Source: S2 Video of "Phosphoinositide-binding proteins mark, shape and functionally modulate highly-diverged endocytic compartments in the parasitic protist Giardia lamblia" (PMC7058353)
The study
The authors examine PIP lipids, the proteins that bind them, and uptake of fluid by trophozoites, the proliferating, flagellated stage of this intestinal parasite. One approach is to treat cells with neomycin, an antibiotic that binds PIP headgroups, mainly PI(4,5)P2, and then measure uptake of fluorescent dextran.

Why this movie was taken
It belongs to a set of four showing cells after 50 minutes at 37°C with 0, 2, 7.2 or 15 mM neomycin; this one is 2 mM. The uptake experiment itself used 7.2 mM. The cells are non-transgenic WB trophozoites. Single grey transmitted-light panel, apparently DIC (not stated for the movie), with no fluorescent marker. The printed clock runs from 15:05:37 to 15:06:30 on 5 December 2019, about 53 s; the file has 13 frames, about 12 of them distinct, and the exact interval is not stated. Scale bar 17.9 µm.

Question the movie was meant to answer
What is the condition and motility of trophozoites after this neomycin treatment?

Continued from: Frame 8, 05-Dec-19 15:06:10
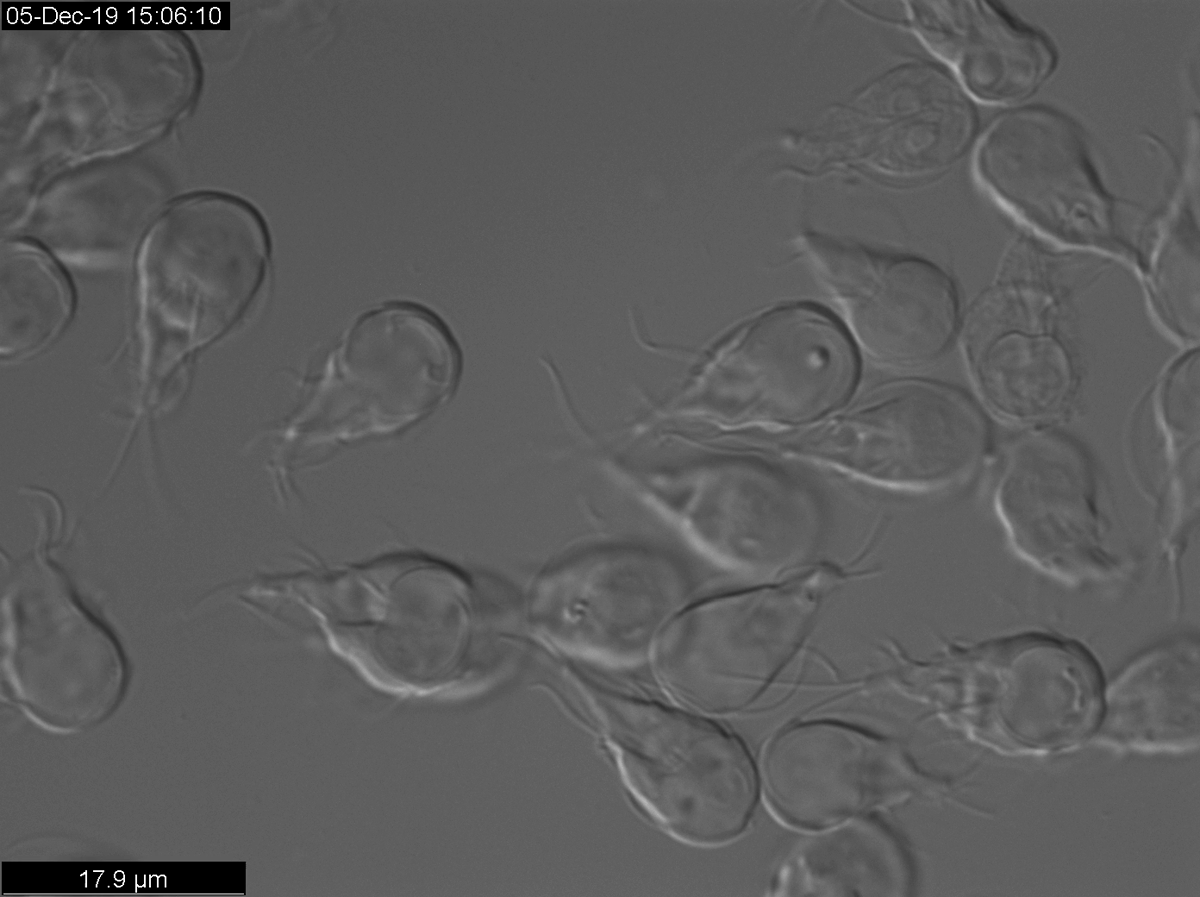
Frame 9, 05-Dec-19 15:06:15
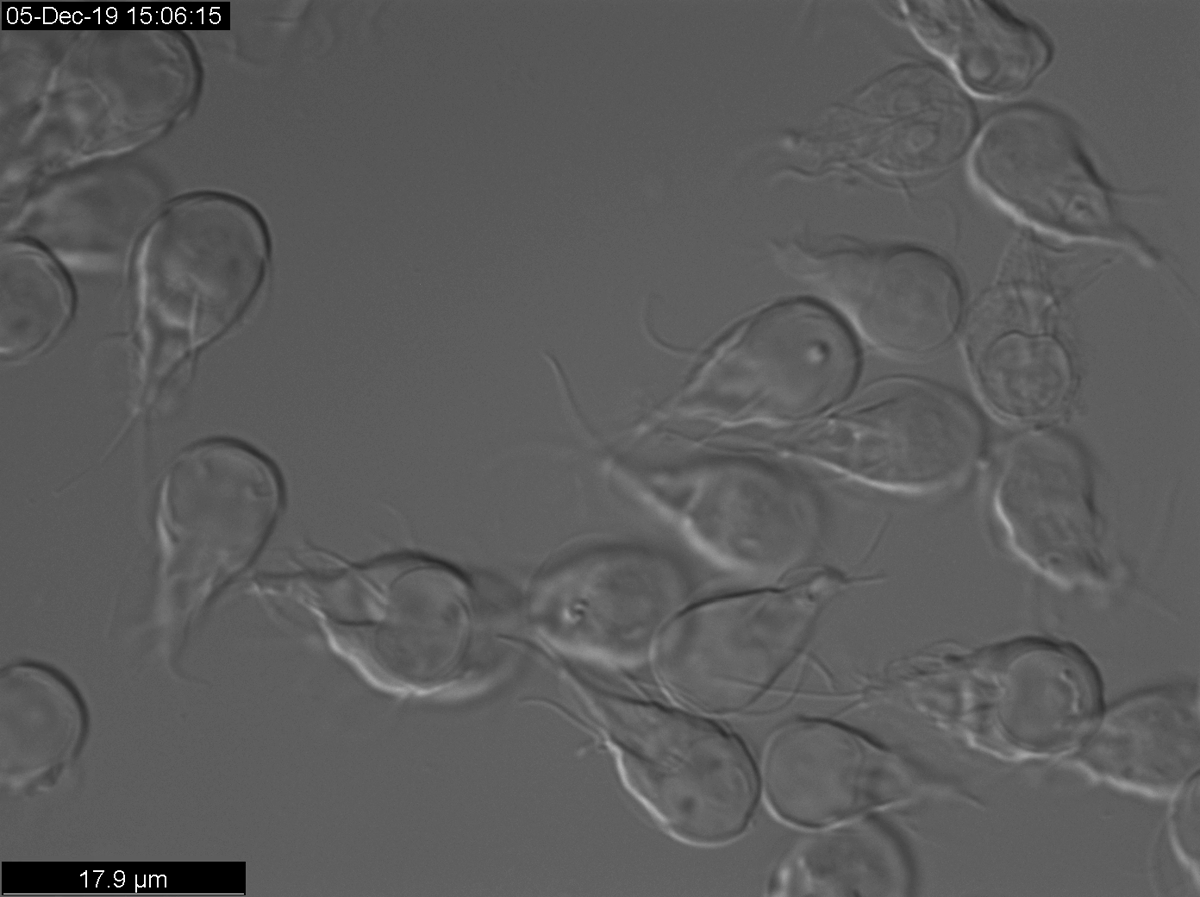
Trophozoites that are not gripping keep moving past attached neighbours, but this interval again looks more like drift than swimming. The well-shaped cell in the left-hand space is the one seen there 5 s ago, recognisable by the small notch at its front rim. It has shifted about 16 µm, at least 3 µm/s, rotating some 30° and again moving largely tail-first. *Giardia* normally swims front first, so drift or an unseen loop is likelier than direct swimming. Still neighbours do not exclude flow, because gripping discs would resist it.

At the right edge, two cells have left and another has entered. The disc-bearing cell has stopped after its three forward steps, and the cell ahead of it has turned. The central trophozoite stays put with a flagellum repositioned, and the pivoting cell swings its tail back about 15°, so these cells still show activity that drift alone explains poorly. The two-nucleus cell and its granular neighbour remain still.

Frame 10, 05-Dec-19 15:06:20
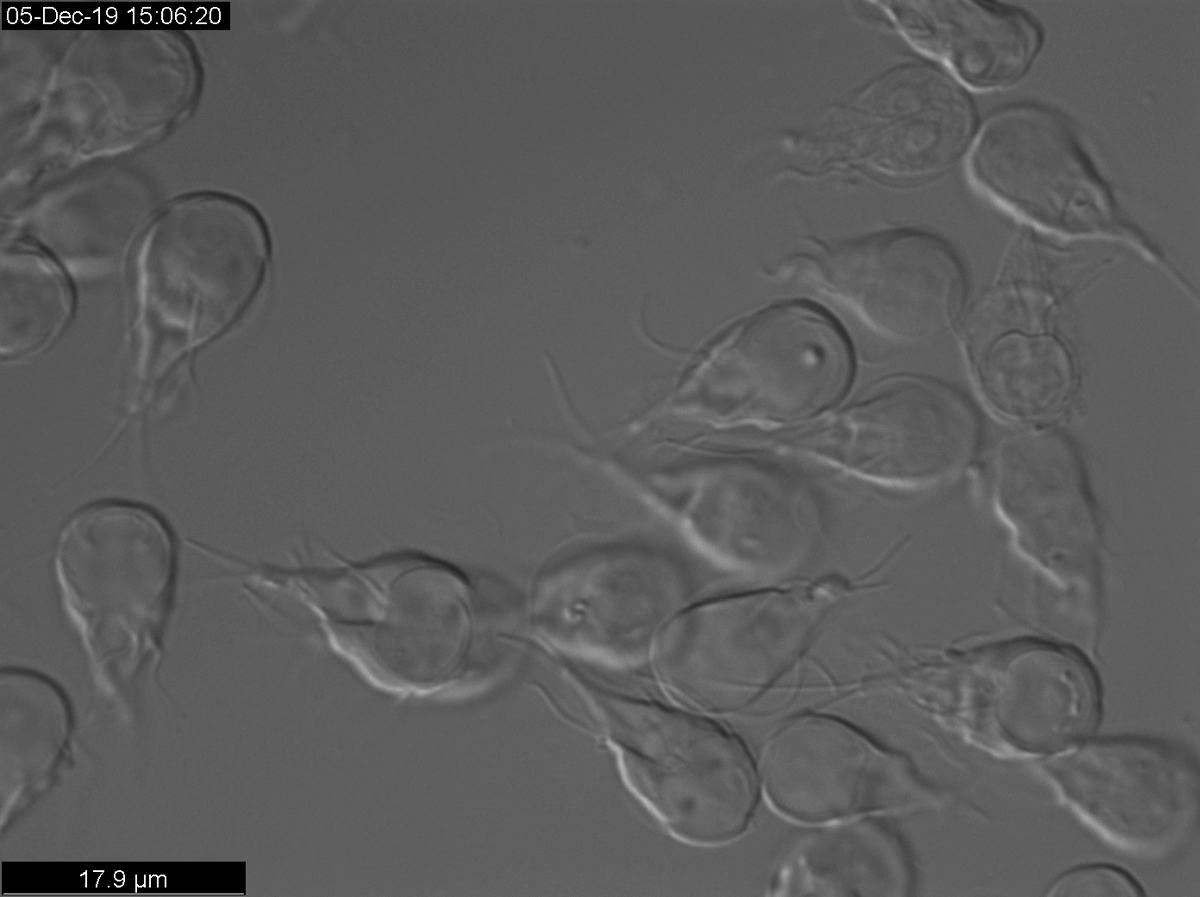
Unattached trophozoites still look more carried than swimming. The well-shaped cell in the left-hand space shifts about 9 µm in 5 s, sideways and toward its tail while rotating about 20°, its fourth successive step that was not front first. A cell at the right edge moves a few micrometres in a broadly similar direction while turning, as would one now at the lower edge if it came from that side. A shared heading fits slow flow over loosely held cells, though with three cells, one of uncertain identity, it could be coincidence. Weak swimming after neomycin is also possible, but these sparse frames cannot show it.

Attached cells remain active. The left cell of the lower cluster stays put but extends a flagellum straight behind its tail, and the pivoting cell turns about another 15° the same way as before, with its flagella rearranged. The cell below the granular neighbour has straightened its tail again, some 20 s after bending or rolling it, so this change of posture was reversible. The two-nucleus cell and that neighbour are unchanged.

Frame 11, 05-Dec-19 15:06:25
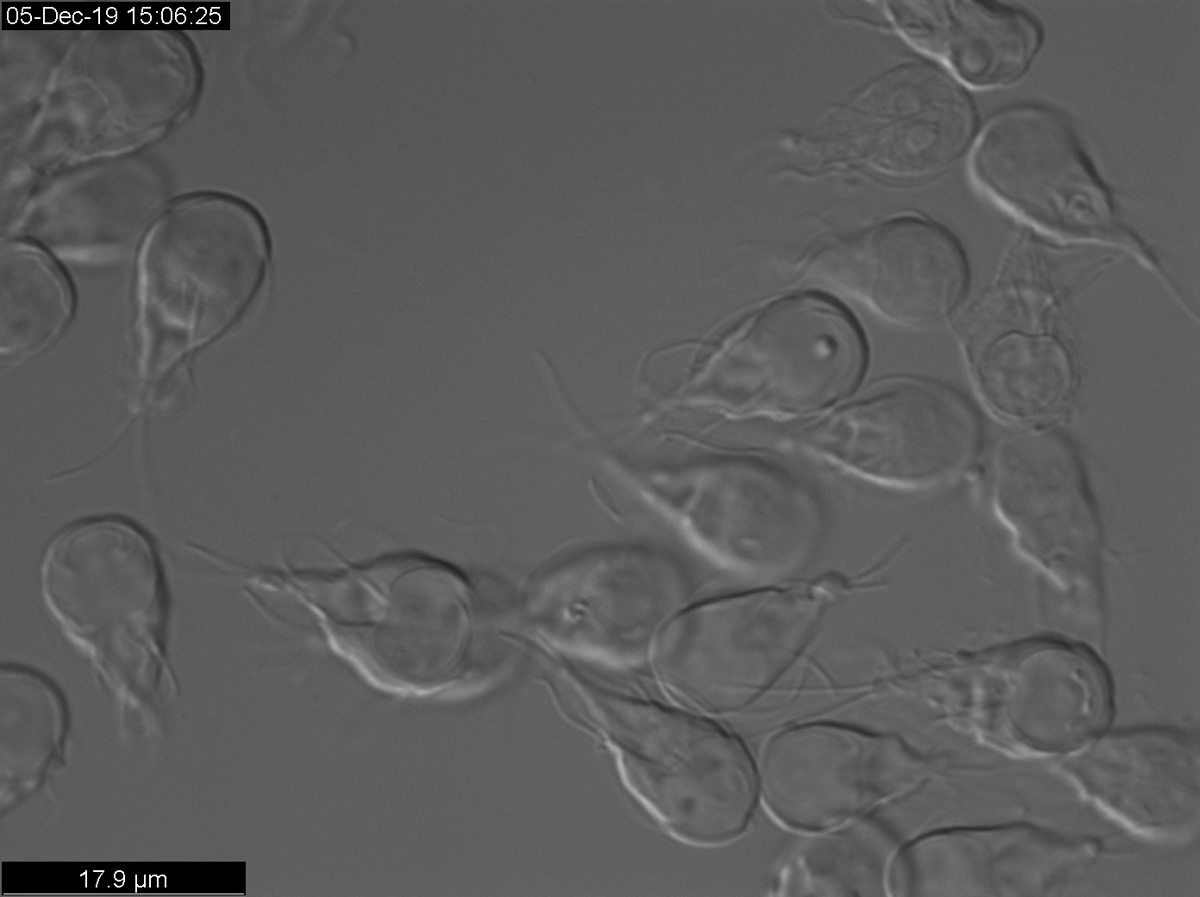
The 2 mM cells are still active in place, but the travel I put down to slow flow has nearly stopped. The well-shaped trophozoite in the left-hand space shifts only about 2 µm, against 9 µm before, still sideways and toward its tail. Its disc outline is clearer, so it may be settling or beginning to grip, though a change in tilt or an easing of flow would look similar. The disc-bearing cell at the lower right resumes with a step of about 1 µm front first, roughly the other way, and its neighbour shifts with it, so steady uniform flow is less convincing.

The rounded cell tucked beneath the disc-bearing one swings its tail some 20° around a fixed front, while the teardrop cell stays put. The central trophozoite creeps about 1 µm forward with a flagellum newly looped, and the pivoting cell turns slightly further the same way as its flagella rearrange. A whole trophozoite now shows at the lower edge, possibly the one whose rim was just visible there before; its route is unseen. The two-nucleus cell and its granular neighbour remain unchanged.

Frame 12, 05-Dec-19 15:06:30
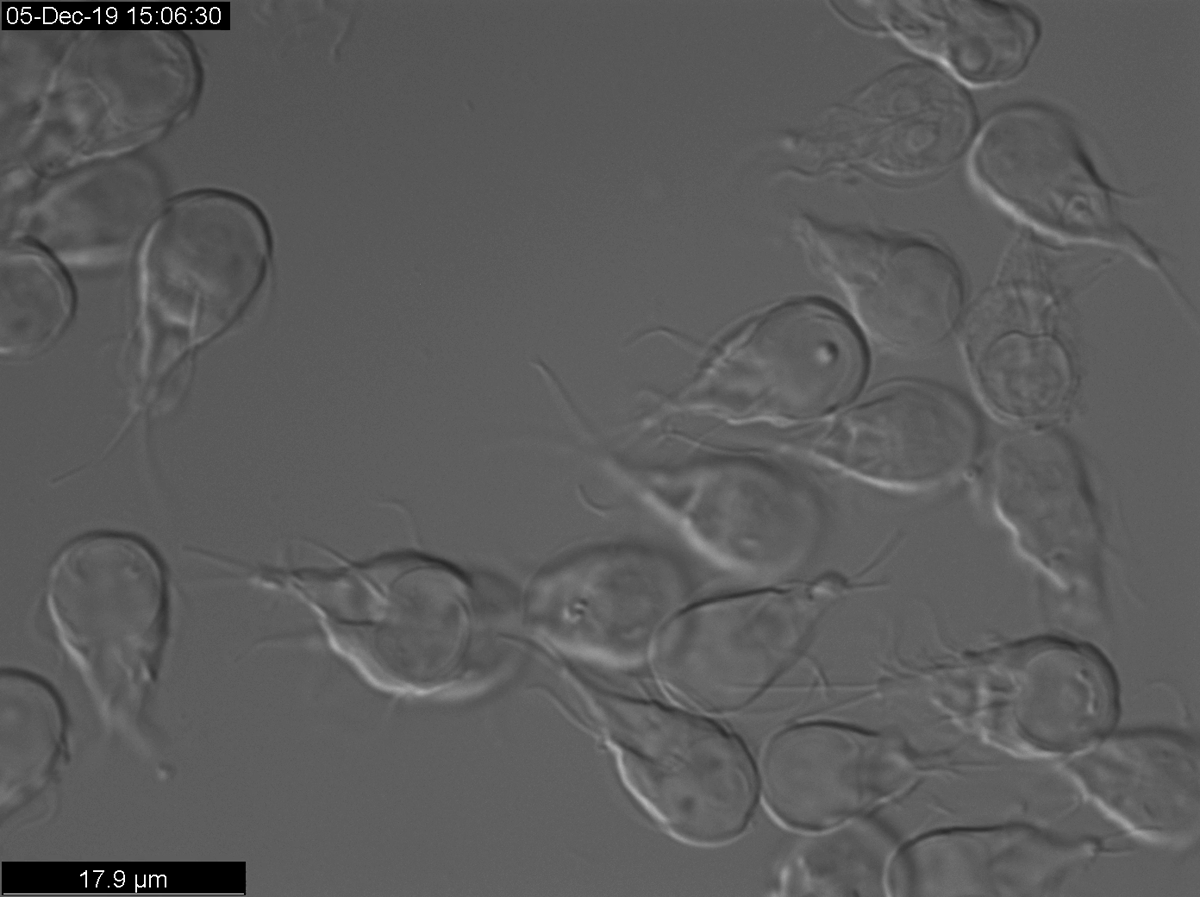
The 2 mM trophozoites end the movie with flagella still working and little net travel. The pivoting cell below the two-nucleus cell reverses once more, swinging its tail nearly 40° back toward that cell while its front shifts about 2 µm. Over the whole movie it has rocked to and fro within an arc of some 80–85°, as a loosely held cell might. Its disc edge sharpens again at this tail angle, as it did before, so that is probably an effect of orientation on the contrast. The central trophozoite stays almost in place, but its looped flagellum is gone and one now extends behind it.

The well-shaped cell in the left-hand space slips only about 1 µm toward its tail, after steps of 9 and 2 µm. Its disc may be gaining grip, or the flow may be fading. The two-nucleus cell and its granular neighbour have not moved throughout, so a minority are probably damaged.

Over 53 s, most cells kept their shape and many stayed active, which argues against general killing or paralysis at 2 mM. Subtler effects on beating or attachment need the untreated control, and this says nothing direct about 7.2 mM.

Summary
*Giardia* trophozoites live by gripping and moving: the ventral disc holds them to a surface, while four pairs of flagella turn and drive them. Neomycin binds PIP lipids, mainly PI(4,5)P2, so a fall in dextran uptake is interpretable only if the cells stay healthy. After 50 minutes in 2 mM, most keep smooth fronts and tapered, flagellated tails. Throughout, one cell rocks its tail to and fro within about 80–85° around a nearly fixed front, probably on a loosely held disc. Around 15:05:56–15:06:05 the lower-cluster teardrop cell and the central cell advance front first, and the disc-bearing cell creeps about 7 µm front first between 15:05:51 and 15:06:30. Several unattached cells come and go on a roughly shared heading. One with a notched front rim moves tail-first or sideways in four successive steps from 15:06:01 to 15:06:20, so drift is likelier than swimming there, and it nearly stops by 15:06:30. Flagella keep changing position on stationary bodies. The two-nucleus cell and its granular neighbour never move and are probably damaged.

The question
The movie answers this partly. Most trophozoites look intact and many remain active after 2 mM neomycin, so the population is not generally killed or paralysed. The best evidence is the rocking cell, the front-first steps of the central and disc-bearing cells (15:05:56 to 15:06:10), which run against the drift of loose cells, and flagella still rearranging at 15:06:30. The longer displacements of loose cells are weaker evidence, since flow could carry them. A minority look damaged, but the 0 mM movie also contains a shrunken, motionless cell with visible round bodies, so neomycin need not be the cause; one field per dose is too few to compare numbers. Frames about 5 s apart cannot give beat frequency or separate all swimming from drift, and attachment was not tested. Nothing here shows fluid uptake or directly vouches for the 7.2 mM dose.

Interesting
1. One cell rocks about its front, while others stay fixed with moving flagella, so disc grip may vary between cells. In the 0 mM movie one cell also turns by roughly 80–90° about its front, so such turning does not by itself point to neomycin. The rocking is clear; its cause is not, since crowding could contribute. Fast imaging of sparse cells at each dose, with interference reflection microscopy or controlled shear, would test grip.

2. The granular neighbour keeps a clear disc outline despite its ragged margin. The disc's microtubule skeleton may outlast other cell structure. I am moderately sure of the outline, but not that the cell is dying. A viability dye with a tagged disc protein would tell.

3. The central cell carries one round, refractile body near its front, which travels with it for about 8 µm. It could be a vacuole, an inclusion or part of the disc's bare area. The body is clear; its identity is a guess. Dextran loading, a membrane dye and electron microscopy, compared with untreated cells, could identify it.

